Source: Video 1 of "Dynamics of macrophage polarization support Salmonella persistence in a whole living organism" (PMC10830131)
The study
The authors inject Salmonella Typhimurium into the hindbrain ventricle, a closed compartment, of living, anaesthetised zebrafish embryos at 2 days post-fertilisation, and follow bacteria and innate immune cells over hours to days by live imaging.

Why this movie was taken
It is part of the basic description of the first hours after injection. The embryo is Tg(mfap4:mCherry-F), in which macrophages carry a farnesylated mCherry (red). The bacteria express GFP (green); red and green overlapping in projection appear yellow. There is one panel, labelled "Salmonella" (the infected condition); no PBS-injected control is shown in this file. Light sheet fluorescence microscopy; each frame is a maximum projection of a 3D stack, so overlap in the image does not by itself prove that one object is inside another. One stack per minute for about 2 h; the printed clock runs from 35 to 154 min post-infection. Many file frames are repeats (about 121 distinct of 360). Scale bar 30 µm. No anatomical structures are labelled in the frames.

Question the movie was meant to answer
What do macrophages and bacteria do at the injection site over this period, and how do they interact, if at all?

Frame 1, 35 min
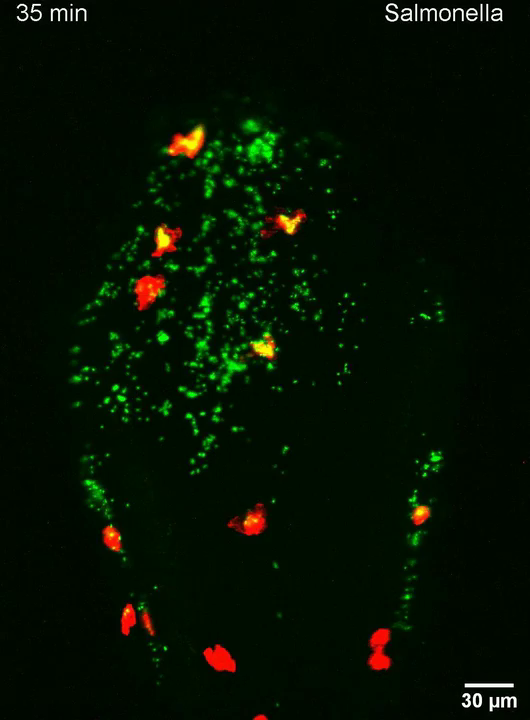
The hindbrain ventricle is a fluid-filled cavity lined by neuroepithelium, and the injected Salmonella meet embryonic macrophages in it. At 2 days there is no working adaptive immunity, so defence rests on innate cells; neutrophils may be present but carry no label here. In other work, macrophages detect microbial products and damage signals, crawl to the source, engulf bacteria and deliver them to acidifying phagosomes. Salmonella can resist this by remodelling the phagosome into a vacuole where it survives. The movie asks whether macrophages gather, how they contact bacteria, and whether the bacterial load falls or persists.

At 35 min the encounter is already under way. Bacteria are still abundant, scattered as single points and small clumps, densest in one half of the field, with thin files along both flanks that probably follow the ventricle margins. About a dozen mfap4-positive macrophages are present. Four among the dense bacteria carry strong overlapping GFP, and others hold a few GFP points, which suggests early uptake, although projection cannot separate engulfed bacteria from those above or below. Several of these cells are lobed with ragged extensions, as expected of cells probing their surroundings. Macrophages farthest from the dense bacteria are compact and mostly GFP-free; they may be newly arriving or resident outside the cavity.

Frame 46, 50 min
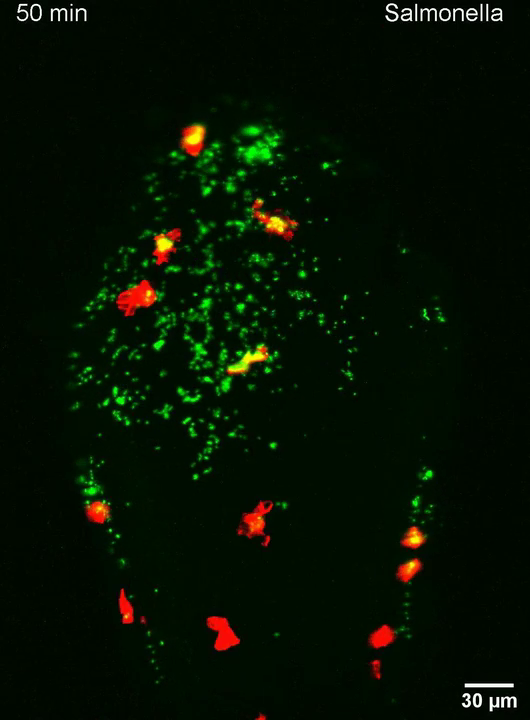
Macrophages are working the bacteria locally rather than converging as a group. Those among the dense Salmonella shift only a few micrometres while remodelling their protrusions, as expected of cells sampling and engulfing nearby prey. From about 43 min, the central one stretches along an adjacent bacterial clump, with GFP overlapping most of its length; it is probably taking up that clump, though projection leaves surface contact possible. The uppermost macrophage, still GFP-rich, retracts its lobes and rounds up.

Along one flank, a second mfap4-positive body grows from a speck at 39–40 min into a GFP-overlapping, cell-sized body beside the first macrophage; squeezing in, division or a separating lobe would all fit. Ahead of them a macrophage touches bacteria at 41–45 min and withdraws, leaving bacteria behind. On the other flank, the macrophage seen below the bacterial clump at 35 min dims away by 40 min, and a cell-sized one returns beside the clump at 47–50 min. That is more likely re-entry into the imaged volume than new recruitment.

A few bacteria leave faint curved streaks about 20 µm long for a single minute, probably swimming or drifting during the stack, while most stay put. Many bacteria outside macrophages remain, so uptake has not visibly cleared the cavity.

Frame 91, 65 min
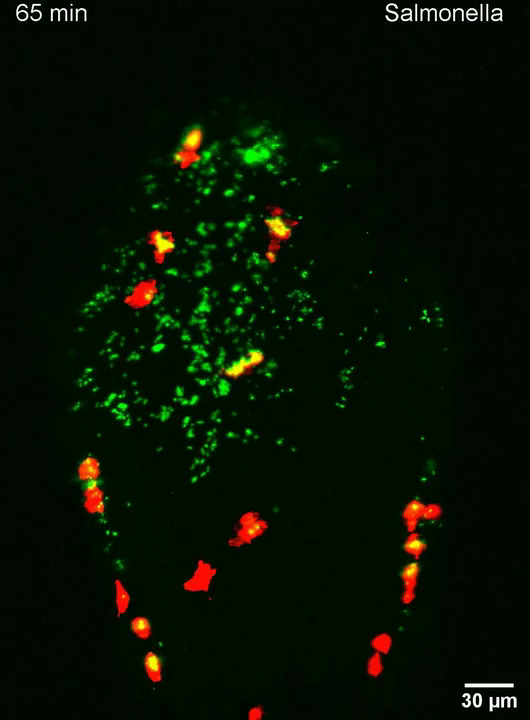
Macrophages are now gathering along the ventricle's flanks, while the sparse bacterial files there lose bacteria by more than one route. On one flank the mfap4-positive bodies rise from two to about four by 65 min as the file thins, but not all of that is uptake: from 53 min the rounded GFP clump at its front travels about 70 µm inward in some 10 min without any mfap4 signal. Neighbouring bacteria stay still, so bulk flow is unlikely; an unlabelled neutrophil may be carrying it, or the clump may have come loose. On the other flank, two bodies now bracket the bacterial clump where one sat, and its free GFP falls to about a third, consistent with uptake or covering. Further back, a speck becomes a strongly GFP-overlapping cell by 55 min, stretches, and resolves into two GFP-containing bodies by 61–62 min. A laden macrophage had dimmed from this spot after about 42 min, so it is probably moving back into the imaged volume, and two touching cells or division could explain the split.

The GFP-free rear midline macrophage crawls about 38 µm toward the bacteria, its thin trailing process suggesting directed migration, possibly chemotaxis. Macrophages within the dense Salmonella keep remodelling with little net movement and retain their GFP, yet many bacteria persist around them.

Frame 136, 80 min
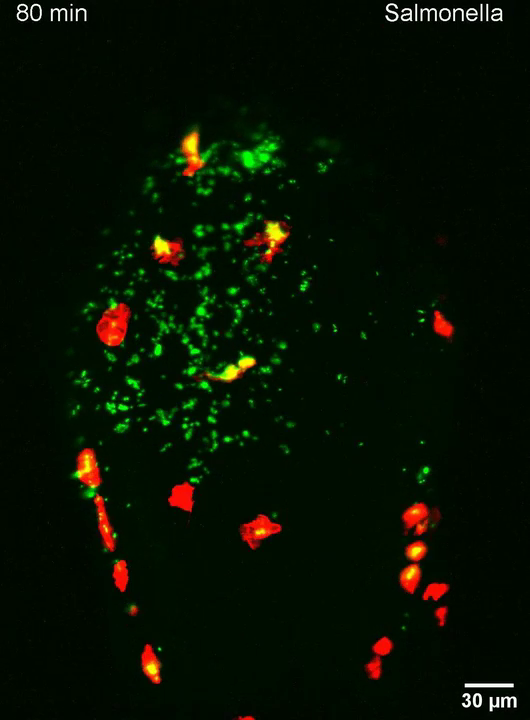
Macrophages are still being recruited, and they now reach prey by directed crawling. The GFP-free rear midline macrophage covers about 50 µm in 15 min, repeatedly reshaping its leading edge, and ends beside the tail of the main Salmonella field. It still shows no GFP, so it has arrived but not visibly fed. Its GFP-containing neighbour barely moves, so not all respond alike. On one flank, an mfap4-positive cell appears beside sparse bacteria from 72 min and two GFP-free bodies appear outside the file from 75 min, probably entering from surrounding tissue.

On the opposite flank, the two macrophages close over the clump at 72 min; one then stretches along the bacterial file, whose free GFP falls by more than half between 74 and 80 min. Uptake fits, although the stretched cell also lies over the file and could hide bacteria.

Within the field, one macrophage crawls about 25 µm toward the margin, then rounds up around dark, membrane-outlined spaces, possibly phagosomes or macropinosomes. The GFP-laden central cell extends a thin process toward nearby bacteria. Some sparse bacteria also vanish away from any macrophage, perhaps by drift or unlabelled neutrophils, but the dense population persists.

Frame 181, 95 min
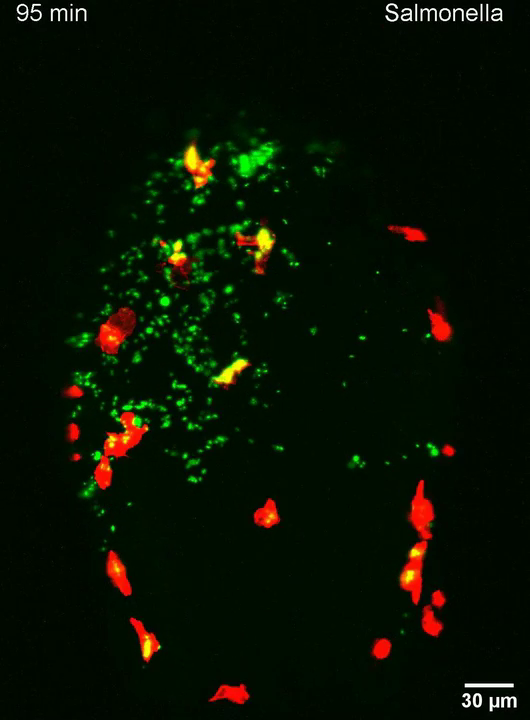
Macrophages keep arriving, while one bacteria-laden macrophage inside the dense Salmonella begins to balloon. From 92 min this GFP-filled cell swells out pale, thin-walled membrane bubbles at its side, and by 94–95 min its GFP lies largely outside them. Ballooning like this accompanies lytic death such as pyroptosis in cultured macrophages [PMC11433784], but shape alone does not identify a pathway.

The GFP-free rear midline macrophage leaves the nearby bacteria uneaten, so the field's tail was not its destination. From about 85 min it crawls some 45 µm sideways and meets the GFP-containing flank macrophage by 92 min. By 95 min the touching bodies push lobes into the field, one cupping a bacterial clump, probably early engulfment. Passing nearby prey suggests that signals from other macrophages or damaged tissue help steer it, though this is a guess.

New GFP-free macrophages appear at the rear midline, outside the bacteria-rich flank and along the opposite flank, where another stretches forward at 87–90 min and then shortens. On the bacteria-rich flank some bacteria come back into view as macrophages move, so part of their earlier loss was covering. The central laden macrophage retracts its thin process. The GFP-containing rear cell forms ring-like protrusions, possibly macropinocytic cups, then draws in by 95 min.

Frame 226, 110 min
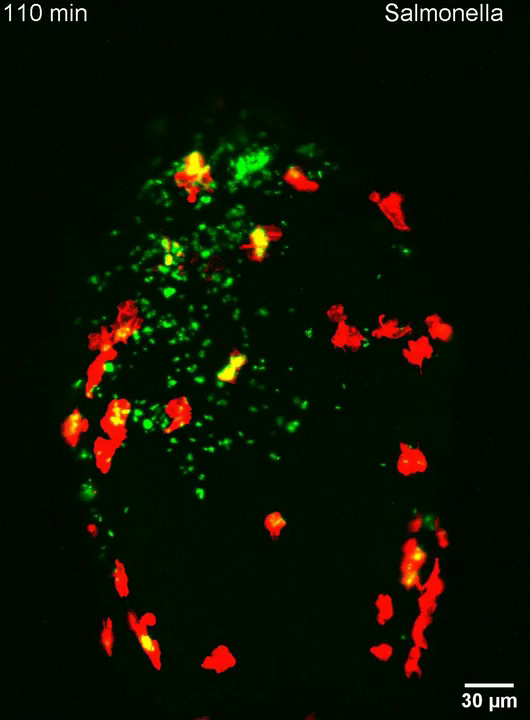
Macrophage recruitment now becomes invasion, with cells entering from both flanks, while the ballooning macrophage falls apart. Its empty membrane bubbles, up to about 14 µm across, come off at 100–102 min and stay nearby as a faint ghost. Its remaining mfap4 signal dwindles to a rim around the GFP, which breaks into separate points at 108–110 min. This sequence fits death that frees bacteria or laden fragments, although their viability is not shown.

On the bacteria-rich flank, the touching macrophages compact, gain GFP-overlapping spots by 97–100 min and part by 105 min. One lobe or cell pushes into the field, and the specks outside the file become full-sized bodies. One appears to join the vacuolated macrophage as nearby free Salmonella thin out, consistent with uptake.

On the opposite flank, a macrophage leaves the file at 98 min and crawls roughly 90 µm inward and forward in 12 min. It overlaps a bacterial clump at 102 min but leaves it behind, so contact did not become capture. Others move forward or line up behind. Another appears anteriorly at 97 min, reaches the large clump by 107 min and draws back, leaving it largely intact.

The rear midline GFP-containing macrophage stops ruffling and contracts to about half its earlier outline, which suggests stress or arrest. Many bacteria persist.

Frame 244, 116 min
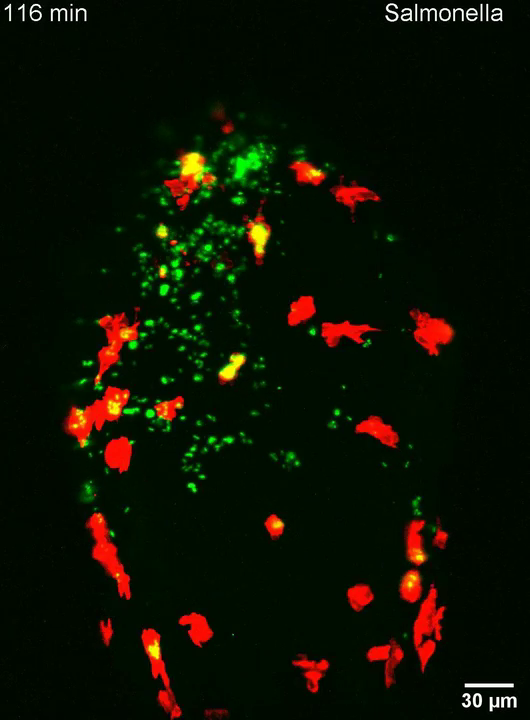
Macrophage recruitment now reaches the cavity interior from the bacteria-poor flank, but arrival still does not mean feeding. There, one GFP-free macrophage crawls forward, then turns inward. A second leaves a group of touching cells and follows it, trailing a thin process, while a third stretches inward from behind; none visibly gains GFP. New macrophages also enter at the rear, suggesting a continuing supply.

Where macrophages meet bacteria directly, overlap grows. The anterior macrophage that had drawn back from the large clump acquires a GFP-overlapping spot, and the one inside the field reshapes against a small clump with GFP points over it; both may be uptake or only contact. On the bacteria-rich flank, a pair stretches apart by 114 min into a GFP-laden and a nearly GFP-free cell, which favours touching cells over division of one loaded cell.

Bacteria-laden macrophages look damaged. The one that broke up has not re-formed: GFP points, small mfap4 fragments and its membrane ghost remain, as expected after death. The uppermost GFP-filled macrophage now swells rounded, hollow-looking mfap4 blebs from one side, much as the first did before it broke up, though it keeps its GFP. The rear midline cell goes on rounding, and its GFP gathers into one compact spot. Many bacteria persist.

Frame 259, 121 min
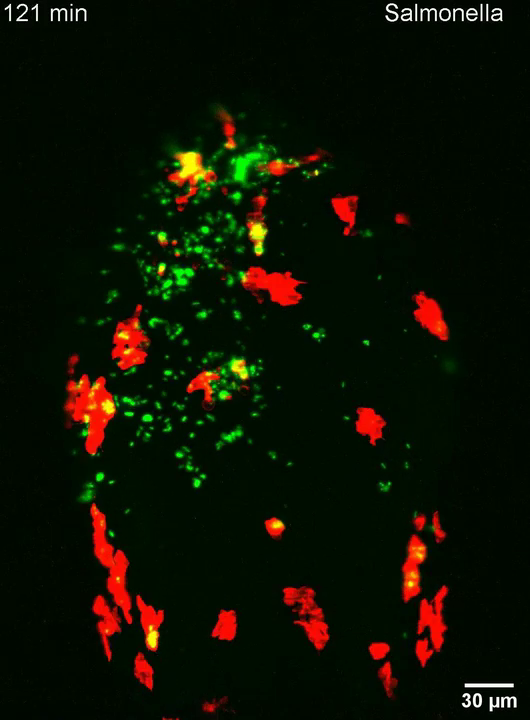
A second bacteria-laden macrophage now breaks down inside the dense Salmonella. The central cell, compact and GFP-filled since early on, loses its smooth outline at 118 min and puts out membrane blebs at 119 min. Within the next minute its GFP scatters into separate points among mfap4-positive fragments and ring-like membranes. This abruptness, against the slow ballooning of the first, fits lysis or another rapid cell death that frees bacteria. In zebrafish larvae Salmonella can kill macrophages by necroptosis [PMC12830592], but the frames cannot identify the pathway or show whether the bacteria are alive.

A neighbouring macrophage crawls about 25 µm and reaches it as the blebs form, then curves around the debris, perhaps to engulf it. This neighbour had lost most of its own GFP overlap by 118 min, so that was probably surface contact.

The uppermost laden macrophage sheds mfap4-positive pieces at 117–119 min while holding its GFP mass, and a new GFP-containing macrophage comes in beside it from the cavity's tip. The GFP-free pair from the bacteria-poor flank joins and reaches the dense field, its front now touching bacteria. The anterior macrophage returns to the large clump, and a GFP-free cell joins the GFP-containing group on the bacteria-rich flank.

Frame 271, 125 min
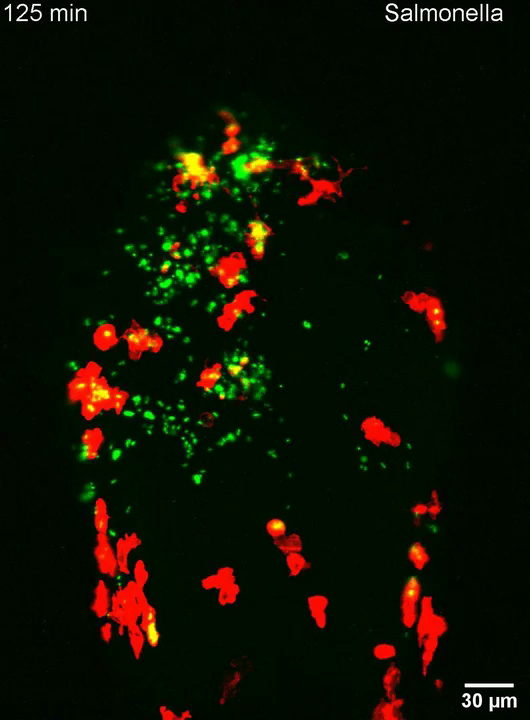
GFP-free recruits now begin to make feeding-like contacts, and cell groups resolve into separate hunters. The joined pair from the bacteria-poor flank stretches and parts by 123 min. Its leader pushes into the dense Salmonella, brushes a GFP-laden macrophage, then compacts with GFP-overlapping spots by 125 min. This may be first uptake or, given the contact, transferred material; its follower stays almost GFP-free. The vacuolated macrophage likewise elongates into two GFP-containing bodies linked by a thin strand. Since another cell seemed to join it earlier, parting fits better than division.

Around the ruptured central cell, the largest GFP mass fragments further and an empty-looking membrane ring drifts off, supporting death. The neighbour gains GFP spots, perhaps by engulfing debris or freed bacteria, but a loose bacterial cluster persists. The uppermost laden macrophage keeps losing small mfap4-positive pieces that stay where they fall, while its GFP mass remains, so it may be dying too.

Anteriorly, a GFP-free macrophage crawls about 20 µm, extending branched processes toward the one overlapping the large clump. At the rear, another separates from its partner and reaches the GFP-containing cell, by now a smooth sphere of less than half its starting outline.

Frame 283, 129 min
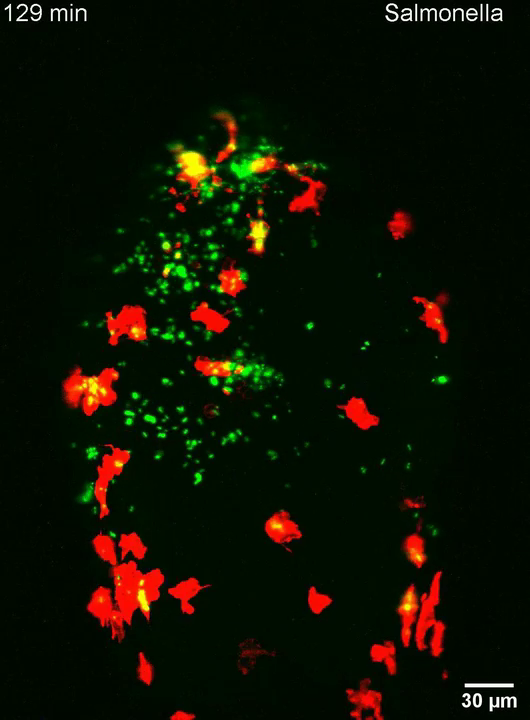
Macrophages now press against another macrophage as well as bacteria. At the rear, the newcomer touching the rounded GFP-containing cell flattens into a ruffled sheet against it by 126–127 min. It then spreads around its side, and by 129 min the two share one outline with the GFP still concentrated in the rounded part. Efferocytosis, the engulfment of a dying cell, would look like this and would pass on any bacteria inside. But the smooth sphere stays distinct beneath the sheet, so close apposition or probing explains it as well, and nothing shows that the rounded cell is dead.

At the central debris, the neighbouring macrophage repeatedly extends over the GFP-rich remains of the ruptured cell and into the loose Salmonella cluster. Its GFP overlap grows, through uptake of debris or bacteria or simply by lying over them. Much of the cluster remains, as does a faint membrane ring.

On the bacteria-rich flank, a rounded macrophage stretches between two GFP-containing neighbours before the groups part, while a cell beside the margin bacteria spreads and gains a GFP spot, suggesting uptake. Another GFP-free macrophage appears on the opposite flank, so recruitment continues.

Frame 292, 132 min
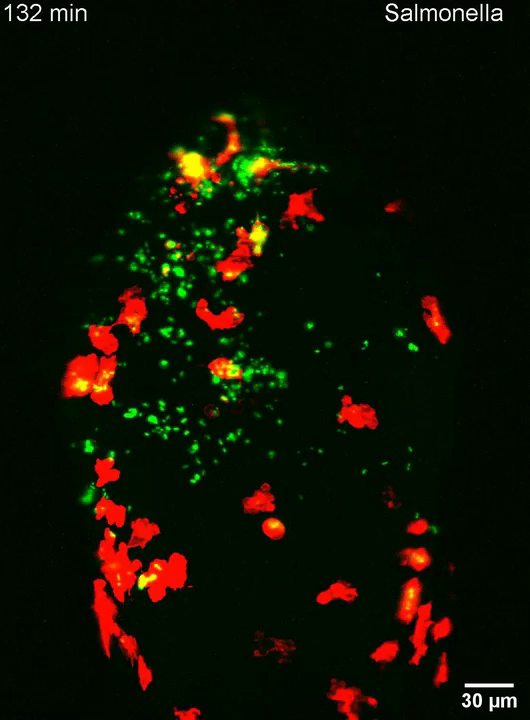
Macrophage contacts prove reversible. The rear newcomer spreads forward from the rounded GFP-containing cell at 130 min, stays attached at 131, and parts completely by 132, leaving that cell whole, smooth and still holding its GFP. The encounter was therefore probing or a failed attempt at engulfment. The remaining cell's roundness could mean stress or early death, but its outline is intact.

On the bacteria-rich flank, a nearly GFP-free macrophage joins the rear group at 130 min and withdraws by 132 with the group's brightest GFP body now against its side. This may be bacterial cargo or a laden cell fragment changing hands, or a laden cell leaving with it. Further forward, other bodies separate, one pair still linked by a strand.

Within the dense Salmonella, the leading recruit stretches back to the GFP-laden cell. The macrophage at the central debris compacts over the GFP-rich remains with more overlap, which may be uptake or covering, and much of the cluster persists.

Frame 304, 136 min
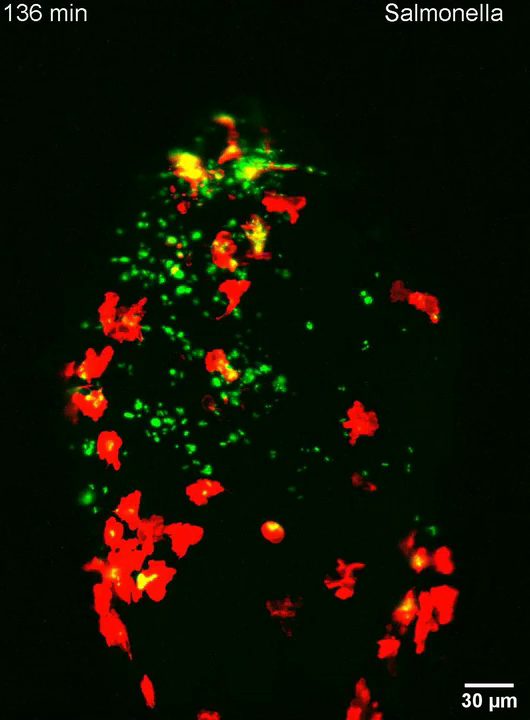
Macrophages keep sampling prey and one another without settling. The rear newcomer leaves the rounded GFP-containing cell, crawls about 35 µm in 4 min behind a ragged front with a thin tail, and touches a clump at the edge of the Salmonella field at 135 min. By 136 it shows a small GFP spot, but the clump remains, so feeding has at most begun. The rounded cell stays put and intact.

On the bacteria-rich flank, the brightest GFP body remains in one macrophage while the nearly GFP-free cell detaches forward. Lasting cargo transfer between them now looks unlikely; two cells had probably adhered. Other neighbours gather into a touching cluster, perhaps through shared attractants.

Within the field, the leading recruit parts from the GFP-laden cell, showing GFP spots again. The macrophage at the central debris has a GFP-rich lobe reaching into the loose cluster, which could be uptake or adhesion to the dead cell's remains. A membrane ghost and many bacteria persist nearby, so clearance remains slow.

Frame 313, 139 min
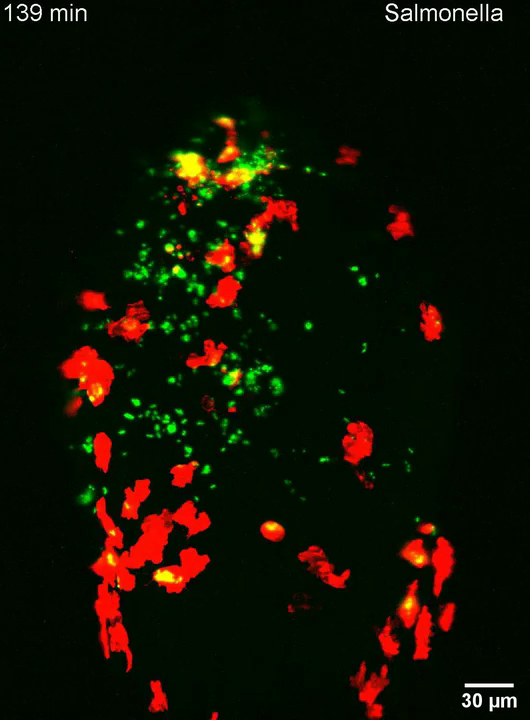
Macrophages close over the large anterior Salmonella clump while the one at the central debris lets go. Anteriorly, mfap4 signal reaches the clump's base by 138 min, and by 139 a GFP-overlapping body spans it as free GFP there shrinks. This fits engulfment, but the source cell is unclear and projection leaves covering possible. Nearby, a nearly GFP-free macrophage stretches back to touch the GFP-laden cell.

At the central debris, the GFP-rich lobe narrows away from its macrophage at 137 min and by 139 stays in the bacterial cluster as the cell crawls off with little GFP. The lobe was therefore probably adherent remains of the dead cell, or less likely a piece shed by the macrophage, and not secured cargo.

On the bacteria-poor flank one new macrophage appears anteriorly by 139 min and another, seen there earlier, comes back into view after fading at 135–136, so not every appearance is a recruit. The rear newcomer again touches bacteria with only a tip of GFP overlap, and the rounded cell is unchanged.

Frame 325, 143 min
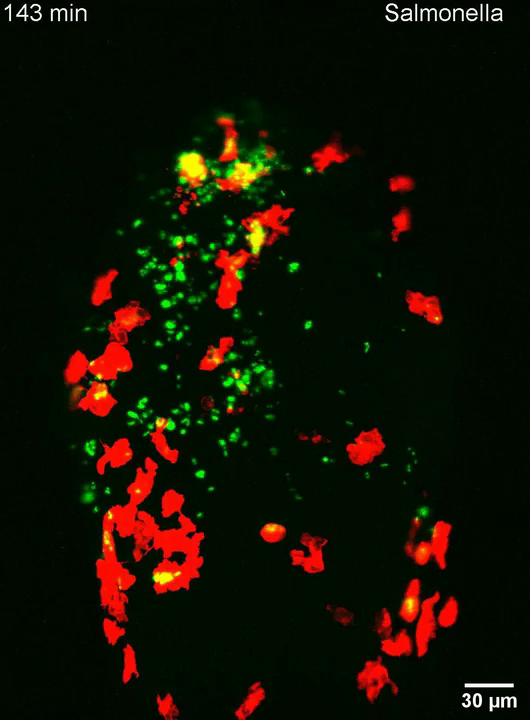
Macrophages at the rear of the bacteria-rich flank now aggregate while feeding stays at the field's edge. By 141 min neighbouring cells join through broad lobes and thin processes, and by 143 they form an open ring with the macrophage carrying the brightest GFP. That cell keeps its cargo, so contact still gives no evidence of transfer; shared attractants or adhesion probably hold the group together, as one cell frees itself forward.

Ahead of them, the macrophage that had touched bacteria with its tip draws in and loses that overlap, then moves forward and stretches to a narrow body nearly 30 µm long, pushing its front into the Salmonella by 143. Its tip forms a GFP-overlapping ring resembling a phagocytic cup, though internalisation is not shown.

At the central debris, the departing macrophage turns back and holds GFP spots but does not reclaim the GFP-rich lobe, which favours cell remains. Within the dense field, two macrophages join and reach the GFP-laden cell. New macrophages appear anteriorly and at the rear midline, so recruitment continues while many bacteria persist.

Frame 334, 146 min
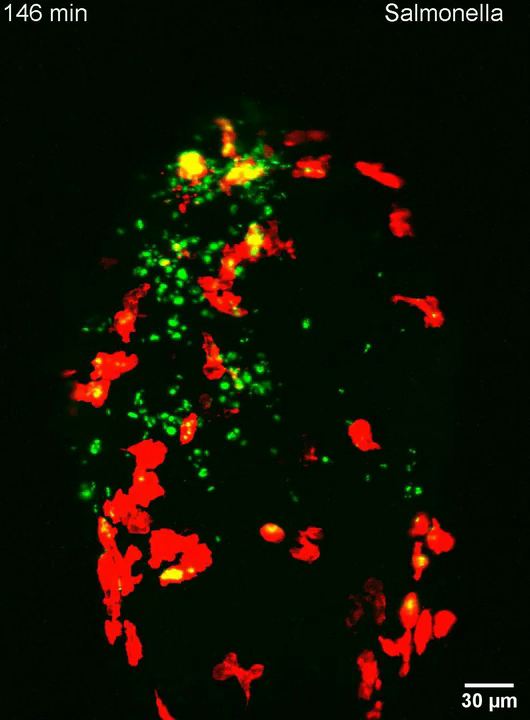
Macrophages of the bacteria-rich flank begin to break out of their aggregate toward the Salmonella. By 144 min two of them have left the ring, and by 146 they form a touching column at the edge of the field, still almost GFP-free. The cell with the brightest GFP stays behind with its cargo, so the group was a temporary gathering.

The elongated macrophage withdraws its ring-like tip by 144 min while bacteria remain, so that ring was probably not a completed phagocytic cup. By 145–146 a small macrophage, probably the same cell, sits compactly among them with several GFP spots, better evidence for uptake.

Within the dense field, the two joined recruits part and by 146 form a chain with the GFP-laden cell again. Anteriorly, macrophages stretch along the margin toward the large clump, whose GFP stays largely macrophage-overlapping. One shows GFP spots by 146 as it passes over isolated bacteria, which may be uptake or overlap. The rounded rear cell remains unchanged, and many bacteria persist.

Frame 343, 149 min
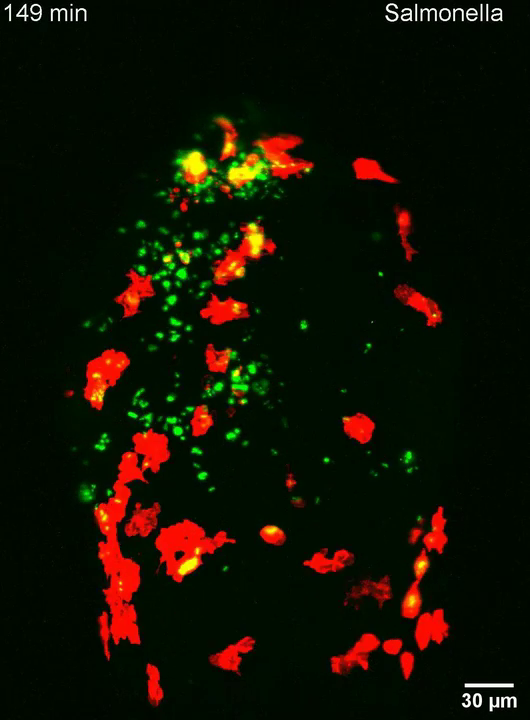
Macrophages are reaching the last stretch to their prey from two sides, but contact still converts slowly into uptake. Anteriorly, the two macrophages at the margin, one of them carrying a line of GFP spots, draw together and touch the large Salmonella clump by 149 min; free GFP persists around it, so its enclosure still looks incomplete.

On the bacteria-rich flank, the column stretches into a chain, its front cell pushing lobes against the field's edge. Behind it, the aggregate with the brightest GFP briefly rejoins the flank cells at 147 min, then pulls away and extends processes toward the midline. One reaches a single bacterium at 148 min, yet by 149 a bacterium, probably the same one, lies free several micrometres away. It may have drifted or swum clear, so touching prey does not guarantee capture.

Within the dense field, the rearmost cell of the chain leaves, while its partner stays against the GFP-laden cell and shows GFP spots. A different macrophage, which had come up the rear midline to the rounded cell, retreats from it and from the main field without disturbing it, so movement is not uniformly toward bacteria.

